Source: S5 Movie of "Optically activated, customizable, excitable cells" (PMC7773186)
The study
The authors use BacMam viruses to put a set of proteins into cultured human HEK293 cells, aiming to build a light-controlled test bed for fluorescent calcium and voltage sensors. The set used here ("Kuhl-CKNaCx") is bPAC, an enzyme that makes cAMP in blue light; CNG, a cAMP-gated channel; the potassium channel Kir2.1; the bacterial sodium channel NavD; and the gap-junction protein connexin-43.

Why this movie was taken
To try imaging two calcium sensors in the same cells at once. Cells carry G-GECO1 (green) and R-GECO1 (red); each gets brighter when calcium rises. An optical splitter sends the two emissions to two halves of one camera: left green, right red, same field of view. bPAC was kept low because the light exciting the green sensor is on continuously. The printed clock runs from 00:00 to 02:08, read as min:s (about 1.3 s per frame; the paper states 150 s of imaging). Scale bar 15 µm.

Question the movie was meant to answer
How does the fluorescence of each sensor behave over time in individual cells, and how do the two channels compare?

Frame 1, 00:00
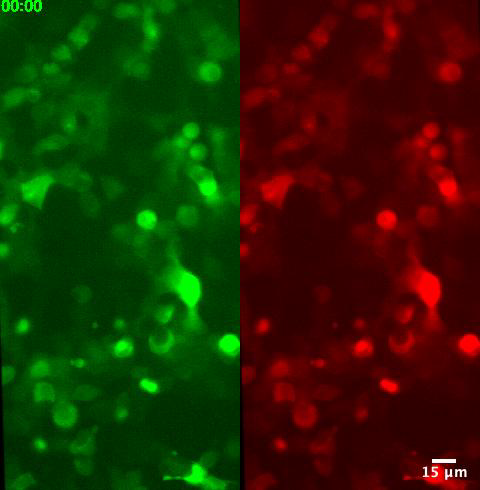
These HEK293 cells, normally electrically quiet, have been given parts meant to make them light-excitable. Kir2.1 should hold the membrane near the potassium equilibrium potential. Blue light makes bPAC produce cAMP, which opens CNG and lets in sodium and calcium. The resulting depolarization can recruit NavD for a regenerative upstroke, Kir2.1 helps restore rest, and connexin-43 can pass current and small molecules between touching cells. Because the light exciting G-GECO1 also drives bPAC, observing the cells stimulates them; low bPAC should slow the cAMP build-up. The test is whether calcium rises brighten both sensors together in each cell.

At this starting point, signal differs greatly between cells: a spindle-shaped cell with processes and several compact round cells are very bright, while many neighbours are dim. One frame cannot separate high calcium from high sensor expression, uneven BacMam delivery or cell thickness. Some bright round cells may be stressed and calcium-loaded, and one crescent-shaped cell probably has a large vacuole or nucleus excluding sensor. Every bright cell has an R-GECO1-channel partner of practically the same brightness, within a few percent, and so does the background. Two sensors made in varying amounts should give ratios that differ from cell to cell, so this already hints that G-GECO1 emission may be leaking into the other half. Changes over time, especially divergent ones, would test that further.

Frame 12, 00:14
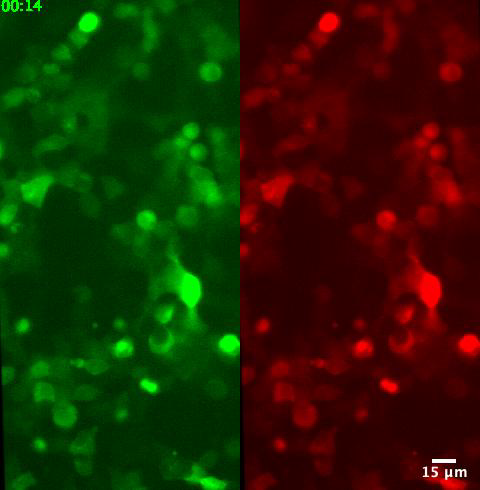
Individual cells are now having separate calcium events, although the whole field gets the same light. In the upper chain, the dim uppermost round cell begins to brighten at about 7 s and is near saturation by 12-14 s. Rising cAMP may have opened enough CNG for rapid calcium entry, perhaps aided by NavD depolarization, though release from stores or spontaneous activity would look similar. Its neighbour in the chain does not follow, so connexin-43 coupling there is either weak or insufficient to trigger it.

Other cells fire at their own times. At the bottom edge, an elongated cell fills with calcium within the first second or so, while the bright cell touching it fades. At the left edge, a nearly invisible cell beside the triangular cell flares, peaks at 7-8 s and is almost gone by 14 s. A compact cell beneath the spindle-shaped cell and a broad cell in the right-hand cluster both peak near 9 s, just as the compact bright cell beside the latter starts to fade. Some of the initial brightness was therefore probably active calcium, not expression alone. Both channels change together, as co-reporting sensors would, but bleed-through remains possible. The spindle-shaped cell's body stays saturated.

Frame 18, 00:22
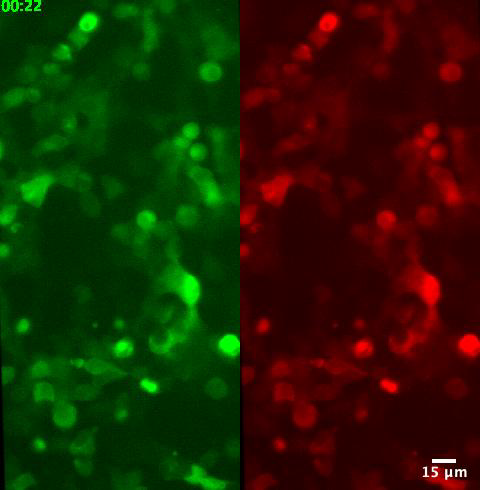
Calcium is now falling and rising in neighbouring cells within one cluster. Beneath the spindle-shaped cell, the compact cell that peaked near 9 s keeps fading and is faint by 20-22 s, as expected if pumps and exchangers are clearing calcium faster than it enters. From about 15 s a curved band brightens between the spindle cell's lower process and the crescent-shaped cell, peaks near 18 s and is already easing by 22 s. Connexin-43 could have passed current or cAMP between these touching cells, but the fall and rise overlap, with no clear travelling front, so independent cAMP thresholds would explain them as well.

The spindle cell's margin dims and its upper process, brightest near 10 s, weakens, while the broad area on its flank also declines slightly. Its earlier brightness was therefore probably partly calcium, though saturation hides the centre of the body. A tapered cell further down slowly brightens, revealing its pointed process, and in the upper chain a second cell starts to rise at about 20 s while the uppermost one is still bright.

G-GECO1 and R-GECO1 channels follow the same pattern, still without excluding bleed-through. The whole field, background included, has dimmed by roughly 15%, so gentle fading in steady round cells may be bleaching; these faster, opposite changes are not.

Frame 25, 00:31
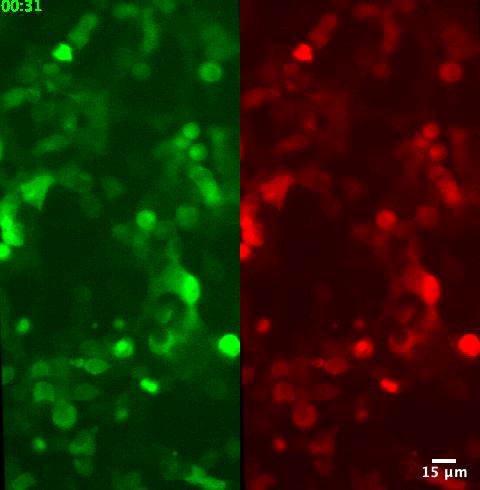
Calcium events are now ending in some cells and starting in others, so the same light is producing transients that are not synchronized across the field. In the upper chain, the uppermost round cell, which rose from about 7 s, falls to about its neighbour's level by 28-31 s. Recovery under continued illumination shows that its brightness was largely calcium; clearance evidently outpaced entry, perhaps as CNG influx was limited by feedback or store release shut down. Another chain cell, rising since about 20 s, climbs to saturation by 30-31 s, but the cell between them shows no comparable rise, which argues against a simple calcium relay.

The left-edge cluster is different because touching cells fire close together. A small lower cell starts first, at about 27 s, and peaks at 30-31 s. The larger, almost invisible cell above it jumps at 28 s, and the next cell up begins to brighten at about 31 s. This upward order is the best hint yet of a signal passing through connexin-43, though staggered cAMP thresholds could do it.

The curved band below the spindle cell and the tapered cell's process fade. The two sensor channels still match, leaving bleed-through unresolved.

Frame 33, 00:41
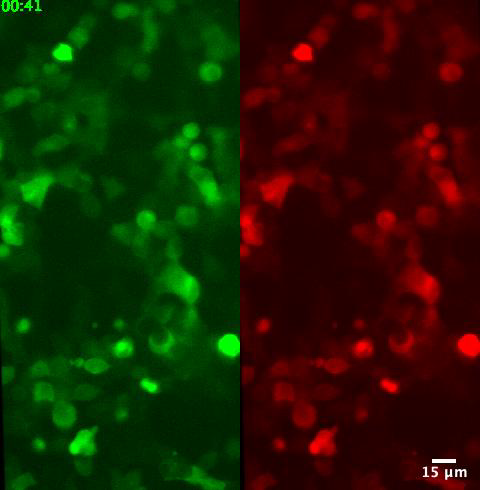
The left-edge cells are passing through one shared bout of calcium activity, cell after cell. At 32 s the large cell steps up again to saturation while the cell above it lights up and peaks at 32-34 s; the uppermost one, next to the triangular cell, peaks last, at about 36 s. The small lower cell is already fading and the large cell, slowest to recover, is still raised at 41 s. Onsets thus moved from cell to cell over about 8 s, as expected if IP3, cAMP or current passed through connexin-43 or released ATP recruited neighbours, while each cell cleared calcium at its own rate. The uppermost cell had fired alone at 7-8 s, so it can also fire without its neighbours. The adjoining triangular cell changes little, so any coupling is selective.

A new event begins in a cell with a short pointed process low in the field. It is dim until about 37 s, clearly brighter by 40 s and brighter still at 41 s. Its immediate neighbours have not followed, so nothing yet shows spread from it.

In the upper chain, the uppermost cell dims while the brightest cell stays high. The spindle cell's body fades clearly as its flank holds level, perhaps because two overlapping cells handle calcium separately. R-GECO1-channel changes parallel G-GECO1's, so bleed-through remains possible.

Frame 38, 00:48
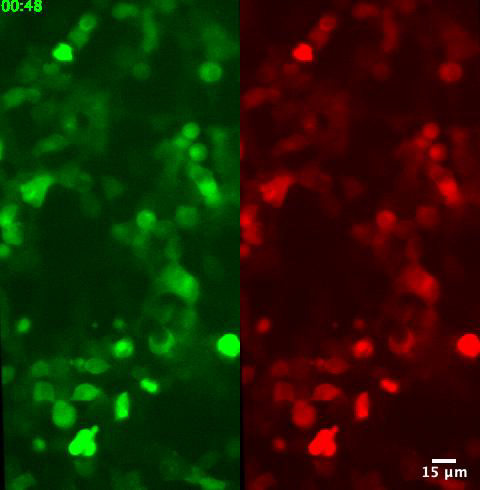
Calcium activity is now clustering in time among the low group of cells around the one with the pointed process, which brightens further until about 44 s and stays near saturation. A nearby elongated cell, faint at 41 s, rises slightly by 44 s, jumps by 45 s and is just past its peak at 48 s. The adjacent round cell rises from 45 s, first at the end facing its neighbours, and the drop-shaped cell touching that end follows at 45-48 s. Neighbours therefore responded several seconds after the pointed-process cell.

The ordered lag between touching cells suits cAMP, IP3 or current passing through connexin-43. The elongated cell has no visible contact, so released ATP or its own cAMP threshold is as plausible. Other close cells stay dim.

The uppermost chain cell rises again by 48 s, and the compact cell of the right-hand cluster, bright at the start, re-brightens from about 46 s, so individual cells can repeat their transients. The left-edge and spindle cells keep declining. R-GECO1-channel changes again match, so bleed-through remains open.

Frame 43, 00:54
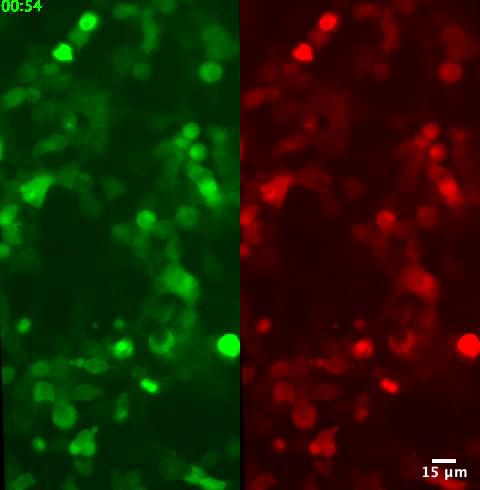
The low group of cells is now clearing its calcium within a few seconds of one another, although the cells had loaded it one after another. The elongated and round cells fall from about 48 s, the drop-shaped cell from about 49 s and the pointed-process cell from 50 s. All but the last are back near their earlier levels by 54 s; the round cell had risen least, so its fall looks smallest. The pointed-process cell, elevated since about 40 s and saturated from 44 s, therefore stayed loaded longest. Pumps and exchangers are probably outpacing entry as CNG influx or store release wanes. The similar timing could reflect repolarization through connexin-43, but the elongated cell has no visible contact. The bright oblong cell nearby stays steady, so dimmer excitation is not the cause.

Meanwhile, the uppermost chain cell climbs to a strong peak at 54 s, while the cell below it stays dim. This confirms its repeat transient and again argues against relay along the chain. The compact cell of the right-hand cluster also completes a second rise, peaking near 51 s. At the bottom edge, the elongated cell peaks at about 50 s as the cell touching it starts a slower rise. Both sensor channels follow these changes without visible lag, which still does not exclude bleed-through.

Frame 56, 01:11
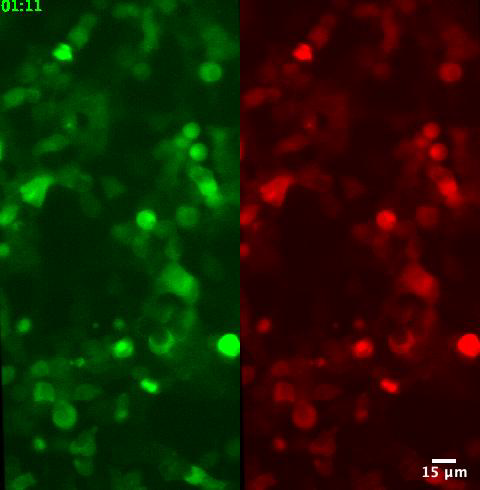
Recovery now dominates: cells are clearing calcium despite continuous bPAC excitation. The uppermost cell of the upper chain is still strong at 57 s, drops steeply through 62 s and is below its dim neighbours by 66 s, completing its repeat transient. Pumps and exchangers outpaced entry, perhaps because cAMP was degraded, CNG current was limited by calcium feedback, or store release ended. The brightest chain cell stays saturated until nearly 70 s, so either its calcium is sustained or it expresses much more sensor.

In the low group, the pointed-process cell fades most by about 60 s, then more slowly, and the tapered cell beside small bright spots sinks almost into background. A left-edge cell also fades.

Activity has not stopped. The round mid-field cell rises from about 51 s to a first hump near 60 s, dips, then climbs again. The compact right-cluster cell peaks a third time at about 70 s, some 18 s after its last, while a round cell above it brightens very slowly. At the bottom edge, one elongated cell fades while the cell touching it dims, then re-brightens by 71 s, so even touching cells need not share calcium cycles.

Both channels match in strength as well as timing. R-GECO1 is itself altered by blue light (PMC3586699), so two independent sensors would not be expected to agree this closely; bleed-through is the simpler reading.

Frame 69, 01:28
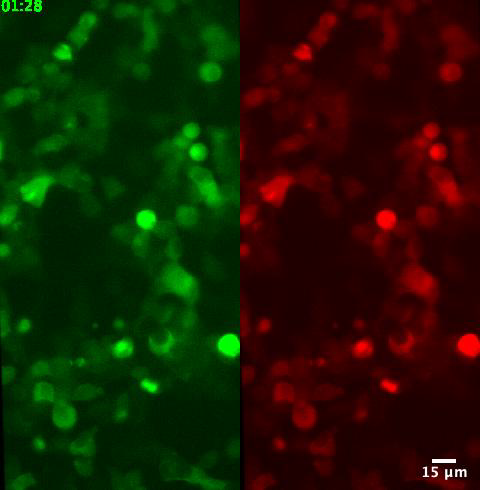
The cells now show two kinds of calcium behaviour under the same light: brief repeated transients and slow loads. In the upper chain, the uppermost cell rises again from about 80 s, peaks near 84 s and is mostly recovered by 88 s, roughly 30 s after its last peak. This event lasts only about 5 s at half height, against about 10 s for the previous one. The recurrence suggests a slow cycle, perhaps of cAMP synthesis and breakdown with calcium feedback on CNG, or of store release and refilling. The mid-field round cell instead climbs in steps to saturation by about 75 s and stays high, so entry probably exceeds clearance there; saturation would hide any further change. A dim cell just beneath it brightens only slightly, near 87 s, so the calcium load does not spread strongly.

In the right-hand cluster a round cell is gaining calcium still more slowly, creeping upward since about 55 s, while the compact cell below it subsides with small ripples. The re-brightened bottom-edge cell fades within seconds, and the brightest chain cell finally declines, so its high signal was partly calcium.

The R-GECO1 channel again repeats every change at the same strength, which favours bleed-through without proving it.

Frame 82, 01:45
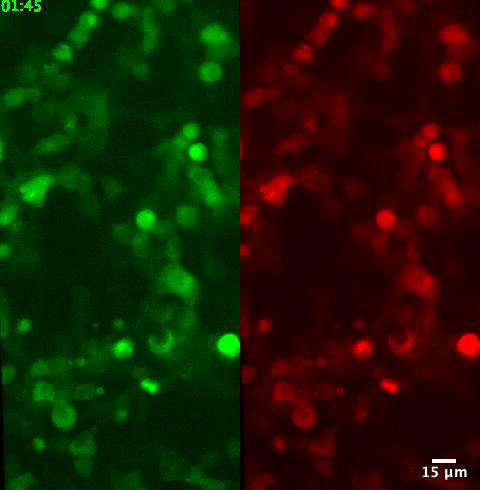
Cells at the top of the field are starting new calcium transients while the slower load in mid-field clears. A cell at the top edge beside the upper chain rises from about 88 s and is on a plateau by 97-100 s. A broad dim cell at upper right rises slowly from about 92 s, then steeply to a peak at 101-102 s, and is already falling by 105 s. They are well separated, so independent cAMP thresholds or store release explain the timing better than direct connexin-43 spread. The uppermost chain cell subsides, then brightens again from about 102 s. It lies next to the top-edge cell, so coupling could have advanced it, but its own recurring cycle explains this too.

The mid-field round cell fades with small fluctuations, so its load now looks like a slow transient, with clearance finally exceeding entry. The round cell in the right-hand cluster does the opposite, still filling gradually. The brightest chain cell and the bottom-edge elongated cell decline. Several compact cells only dim slowly and smoothly along with the background, as bleaching would make them; the rises and abrupt falls elsewhere cannot come from that.

The R-GECO1 channel shows the same rises and falls at the same strength, and the same background fading.

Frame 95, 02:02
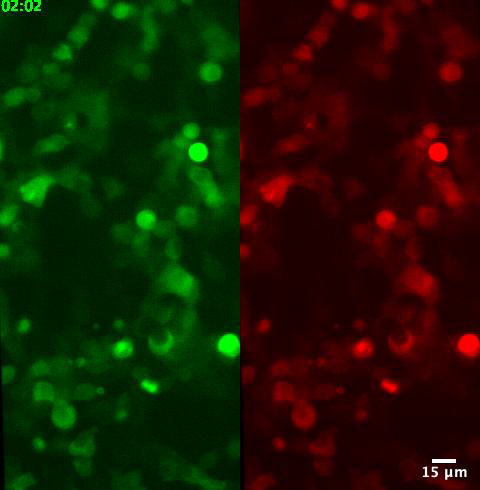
The cells that rose at the top are mostly clearing their calcium while one round cell completes a long, slow load. The broad upper-right cell, falling since about 103 s, is near background by 114 s, so its transient lasted some 20 s. The uppermost chain cell peaks at about 109 s and is nearly recovered by 117 s. Its successive events are now about 37, 30 and 24 s apart, so the cycle repeats but is not fixed. The top-edge cell beside it declines only slowly, and another cell along the top edge brightens gradually, so any coupling there does not synchronize them.

In the right-hand cluster, the round cell that has been filling for about a minute brightens faster from about 109 s and becomes a uniform, saturated disc by 117 s. Influx through CNG or store release has thus slightly outrun clearance for a long time; a regenerative NavD upstroke alone would not take a minute, though it could have added to the last step. The round cell above it does not follow, so a strong calcium rise alone is not enough to recruit it.

Most other cells stay steady, and R-GECO1-channel changes match in strength and time, favouring bleed-through.

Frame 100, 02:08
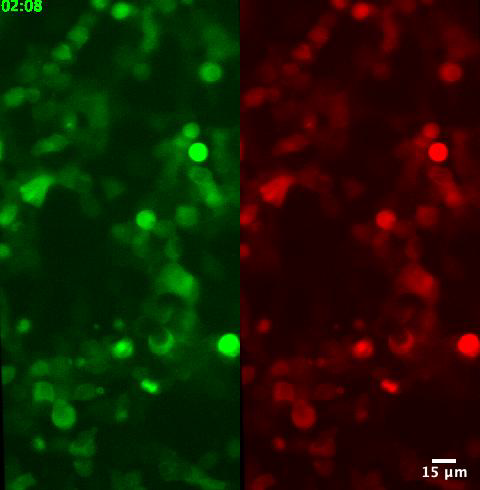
The cells are nearly quiet over these last six seconds despite continuing bPAC excitation, with one clear exception: a cell at the top edge, brightening gradually for half a minute, rises further from about 123 s. In the right-hand cluster, the round cell that filled slowly remains a saturated disc, so calcium entry or release probably still balances clearance there, though saturation would hide a modest change. The round cell above it and the elongated cell below are unchanged, so this calcium load has not visibly recruited them; any connexin-43 coupling here is too weak, or the neighbours are refractory or poorly equipped.

The uppermost chain cell stays low; at its recent 24 s interval another peak would come only after the end, so this pause neither supports nor weakens its cycle.

Across the movie, cells fired mostly at their own times, and a few groups in sequence. No burst swept the whole field, as it does after a brief stimulus in companion movies of these cells, where similar scattered transients also occur beforehand. Light is therefore not shown to be the trigger, and a no-bPAC control is needed. The two halves agreed in strength and timing in every cell, which favours one emission reaching both; single-sensor cells would settle it.

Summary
In these HEK293 cells, the light exciting G-GECO1 should also drive bPAC. The cAMP it makes would open CNG channels, admitting calcium and depolarizing the membrane; NavD can amplify this, Kir2.1 helps restore rest, and connexin-43 can link touching cells. Pumps and exchangers then clear the calcium.

Under shared, continuous light the cells fired mostly asynchronous transients. The uppermost chain cell rose from about 7 s, recovered by about 31 s, and peaked again near 55, 84 and 109 s. Left-edge neighbours fired in order from 27 to 36 s, starting with the lowest. A low group loaded in sequence from about 39 to 48 s and cleared from 48-50 s. A mid-field round cell rose in steps, saturated at about 75 s and then slowly faded. A right-hand round cell filled gradually from about 55 s, faster after 109 s, and stayed saturated from about 117 to 128 s. Many other cells changed only by slow fading, which the background shared. In companion movies of these cells, scattered transients occur before a brief stimulus and a field-wide burst follows it; no such burst appears here, so light remains a possible trigger, not a proven one.

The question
The movie answers the first half well: time courses differ widely between cells, from transients of about 5 s to loads lasting a minute or more. For the second half, the two channels are practically identical. Across 35 cells and regions the R-GECO1-half to G-GECO1-half ratio is 1.00 with a spread of about 1%, transients have the same relative size to within about 5%, no lag is measurable against the 1.3 s frame interval, and the background fades by the same amount. No cell diverged. Two sensors should vary in ratio between cells, bleach differently, and R-GECO1 is itself altered by blue light (PMC3586699), so this closeness is better explained by one emission, probably G-GECO1's, dominating both halves than by two independent sensors. Display scaling could equalize overall brightness but not every cell. The movie therefore does not show independent R-GECO1 reporting; single-sensor cells and raw traces are needed. Saturation hides some peaks.

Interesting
1. The uppermost chain cell repeats its transient at shortening intervals, about 37, 30 and 24 s. This could be a cAMP-CNG feedback cycle or store release and refilling; HEK293 cells stimulated with ATP can oscillate without added channels (PMC4580325). I am confident that it recurs, but not of the mechanism or of a trend from four events. Longer recordings with a phosphodiesterase inhibitor, thapsigargin or calcium-free medium would help.

2. In two groups, neighbours rose seconds apart: the left edge over about 8 s at 27-36 s and the low group at about 39-48 s. Connexin-43 passing IP3 or cAMP would suit such lags; released ATP is an alternative, since one low cell had no visible contact. Elsewhere, touching cells ignored each other, as in the upper chain. The order is clear, coupling uncertain. Test with gap-junction blockers, cells lacking connexin-43, apyrase, and stimulation of one cell.

3. Several bright compact cells, including a saturated one at the right edge and the oblong one in the low group, show no transients. They may be stressed and calcium-loaded, rich in sensor, or lacking bPAC or CNG; saturation may also mask changes. The cause is very uncertain. Test with a viability dye, ionomycin then chelator, lower exposure, and staining for each component.

